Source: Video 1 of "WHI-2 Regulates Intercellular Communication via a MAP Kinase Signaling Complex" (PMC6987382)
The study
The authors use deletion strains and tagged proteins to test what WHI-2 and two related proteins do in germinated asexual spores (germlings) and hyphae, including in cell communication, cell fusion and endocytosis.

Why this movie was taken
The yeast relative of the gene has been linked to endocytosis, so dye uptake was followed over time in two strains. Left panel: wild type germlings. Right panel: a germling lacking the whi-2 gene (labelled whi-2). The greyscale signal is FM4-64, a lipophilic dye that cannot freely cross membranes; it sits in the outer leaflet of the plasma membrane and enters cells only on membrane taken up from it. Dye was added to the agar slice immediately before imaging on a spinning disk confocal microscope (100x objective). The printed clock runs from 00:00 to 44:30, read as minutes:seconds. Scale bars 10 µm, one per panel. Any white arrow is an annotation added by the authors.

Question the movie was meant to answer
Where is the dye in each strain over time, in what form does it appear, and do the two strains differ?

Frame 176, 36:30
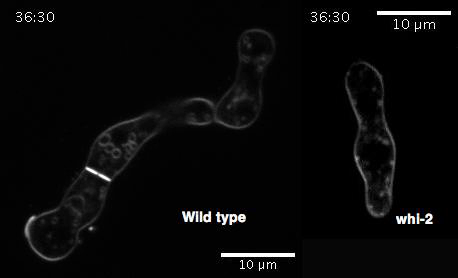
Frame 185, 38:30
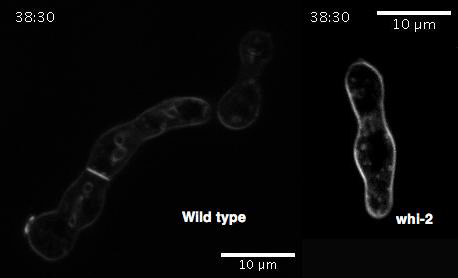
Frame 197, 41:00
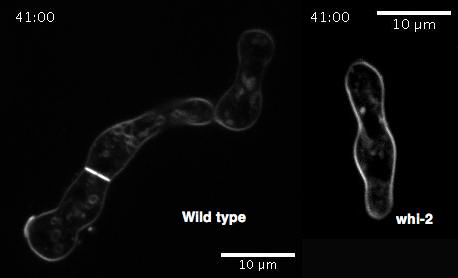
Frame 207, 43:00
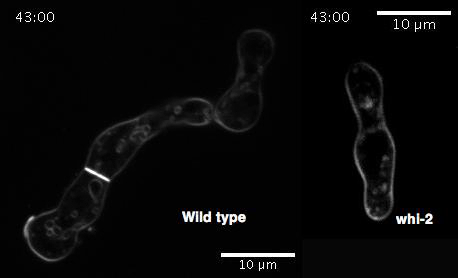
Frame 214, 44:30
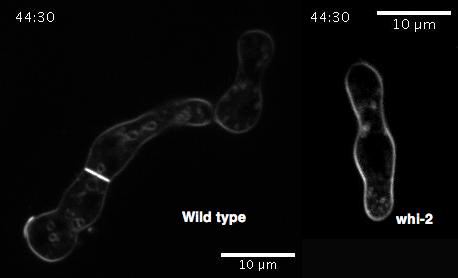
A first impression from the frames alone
A curved dye-labelled boundary moves between two dark regions, as if large unlabelled compartments shift through the neck. Seen: at 40:30 a continuous U-shaped line bulges from the neck into the widest part, with dark space on both sides. By 41:00 and 41:30 the line has broken up and an elongated dark region occupies the neck. By 44:30 a broad dark area fills the widest part. Related lines cross the neck at 31:30 and 33:00. Inference: the line may be cytoplasm or membrane squeezed between two large dye-poor vacuoles, one of which deforms or moves through the neck. Membrane that stays poorly labelled for over 40 minutes while endosomes are bright would suggest a block before the vacuole. Nuclei, lipid bodies or out-of-focus regions are alternatives.

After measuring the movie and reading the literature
Dark vacuole-like compartments shift in one whi-2 cell
In the one mutant fungal cell filmed, two large dye-poor compartments, probably ordinary vacuoles, change shape and shift around the cell's narrow neck, with a bright band of cell material between them.

The cause proposed by the first reader, a block before the vacuole, is untested: there is no vacuole marker, nuclear marker or z-stack, and only one mutant cell was filmed. Two results also count against it. The bright line is about 1.9-3.2 times arm cytoplasm in 5 of 6 profiles, overlapping the 2.4-3.6 of the selected wild type rings, so labelled membrane may be present. And dark, unringed zones of 5 um2 or more appear at 7 of 12 usable wild type times, mainly in the conidium.

What is seen is real but simpler. In this cell two large dye-poor zones lie above and below the neck. From 38:30 to 41:00 the upper zone's leading edge advances about 3.6 um and the lower zone's top retreats about 3 um. A curved bright line tops the lower zone at 40:30. Membrane width and brightness are steady from 39:00 to 41:30, which argues against a gross focus change. They are not steady at 42:00-43:30, so the return of the boundary is less secure. 'Dark on both sides' is usually wrong in detail: only 1 of 6 profiles has near-dark signal directly on both sides. Elsewhere a band of cytoplasm lies between line and dark zone.

The zones are old. The belly centre is near black at 17 of 20 sampled times from 6 min on, and a bright neck band already wandered at 8-15 min. The late event is one episode.

Vacuoles are the likeliest identity, by size and deformation; the dark holes in Figure 2B, perhaps nuclei, are 1-2 um by eye. The lower edge shows no rim (maximum 1.02 of cytoplasm, 16 time points), which fits a poorly labelled vacuole membrane. But edge tilt could hide a weak rim, and the wild type rings were chosen for brightness in one germling. The mutant panel's black level is clipped, so dark does not mean dye-free.

The source paper reports delayed, punctate dye in whi-2 and shifted dye and vacuole signals by flow cytometry. Neither of the two other whi-2 cells in Figure 3 clearly shows the same arrangement, and Video 2 cannot test it. Moving, deforming vacuoles are known in Fusarium germlings and in germinating Neurospora conidia. What remains new is one example, worth repeating with a vacuole lumen dye and z-stacks in several cells of both strains.

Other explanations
1) Fixed structures passing through one focal plane: about 15% for the 39-41:30 shift, higher for the return at 43:00, when membrane brightness and neck width change. 2) Nuclei or a cluster of nuclei: about 8%. For: dark round holes occur in both strains in Fig 2B. Against: those are about 1-2 um by eye, the belly zone is up to about 15 um2. 3) Lipid body: about 4%; FM4-64 leaves small droplets unstained in Fusarium, but size and deformation argue against (inference). 4) Dye-poor cytoplasm with contrast exaggerated by clipping: about 6%; clipping is real, but cytoplasm beside it reads 14-30. 5) Septum: about 2%; the wild type septum stays in place, this line curves, shifts and breaks. 6) Fusion of the two zones: one joined 18.3 um2 region at 41:30 (1 time point); not resolvable at 30 s in one plane.

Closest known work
Nearest for the behaviour: PMC5937734 (opened, passages; Fusarium germlings): a vacuole compartment pinches off, elongates and passes through a narrow fused connection. Same kind of movement; other species, lumen dye, no mutant. Nearest for the mechanism: PMC6987382 (opened; source): delayed punctate FM4-64 and shifted FM4-64/CMAC in whi-2. PMC6702951 (opened, passages; N. crassa): round and tubular vacuolar structures in germinating conidia move fast and change shape. PMC10124863 (opened, passages; N. crassa): 1-3 um prevacuolar compartments that change shape within seconds, but labelled and in hyphal tips. PMC10732065 (opened, one passage): FM4-64 as vacuolar membrane dye in N. crassa. PMC5259722 and PMC3025985: search results only, not opened. Left as new: a single example of large dye-poor zones shifting in a whi-2 germling.

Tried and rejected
Outline-based kymograph failed because the outline did not close; replaced by a registered fixed mask. The membrane-width step of a check crashed and was redone in a check. First wild type ring search landed on plasma membrane or septum and was discarded. The automatic boundary tracker is noisy before 38 min; its early steps and its weak correlations with width (0.11, 0.17) are not used as evidence. One wild type time (39:00) had a failed cell mask and is excluded, leaving 12. Compartment volume cannot be judged in one plane. Nine literature searches found no paper on dye-dark vacuoles in a whi-2 mutant; the Bowman 2009 and 2015 vacuole papers did not come up. Corrections to my first version: membrane width was steady to 41:30, not 42:00; searches numbered nine, not ten; signal directly on both sides of the line is usually not dark.

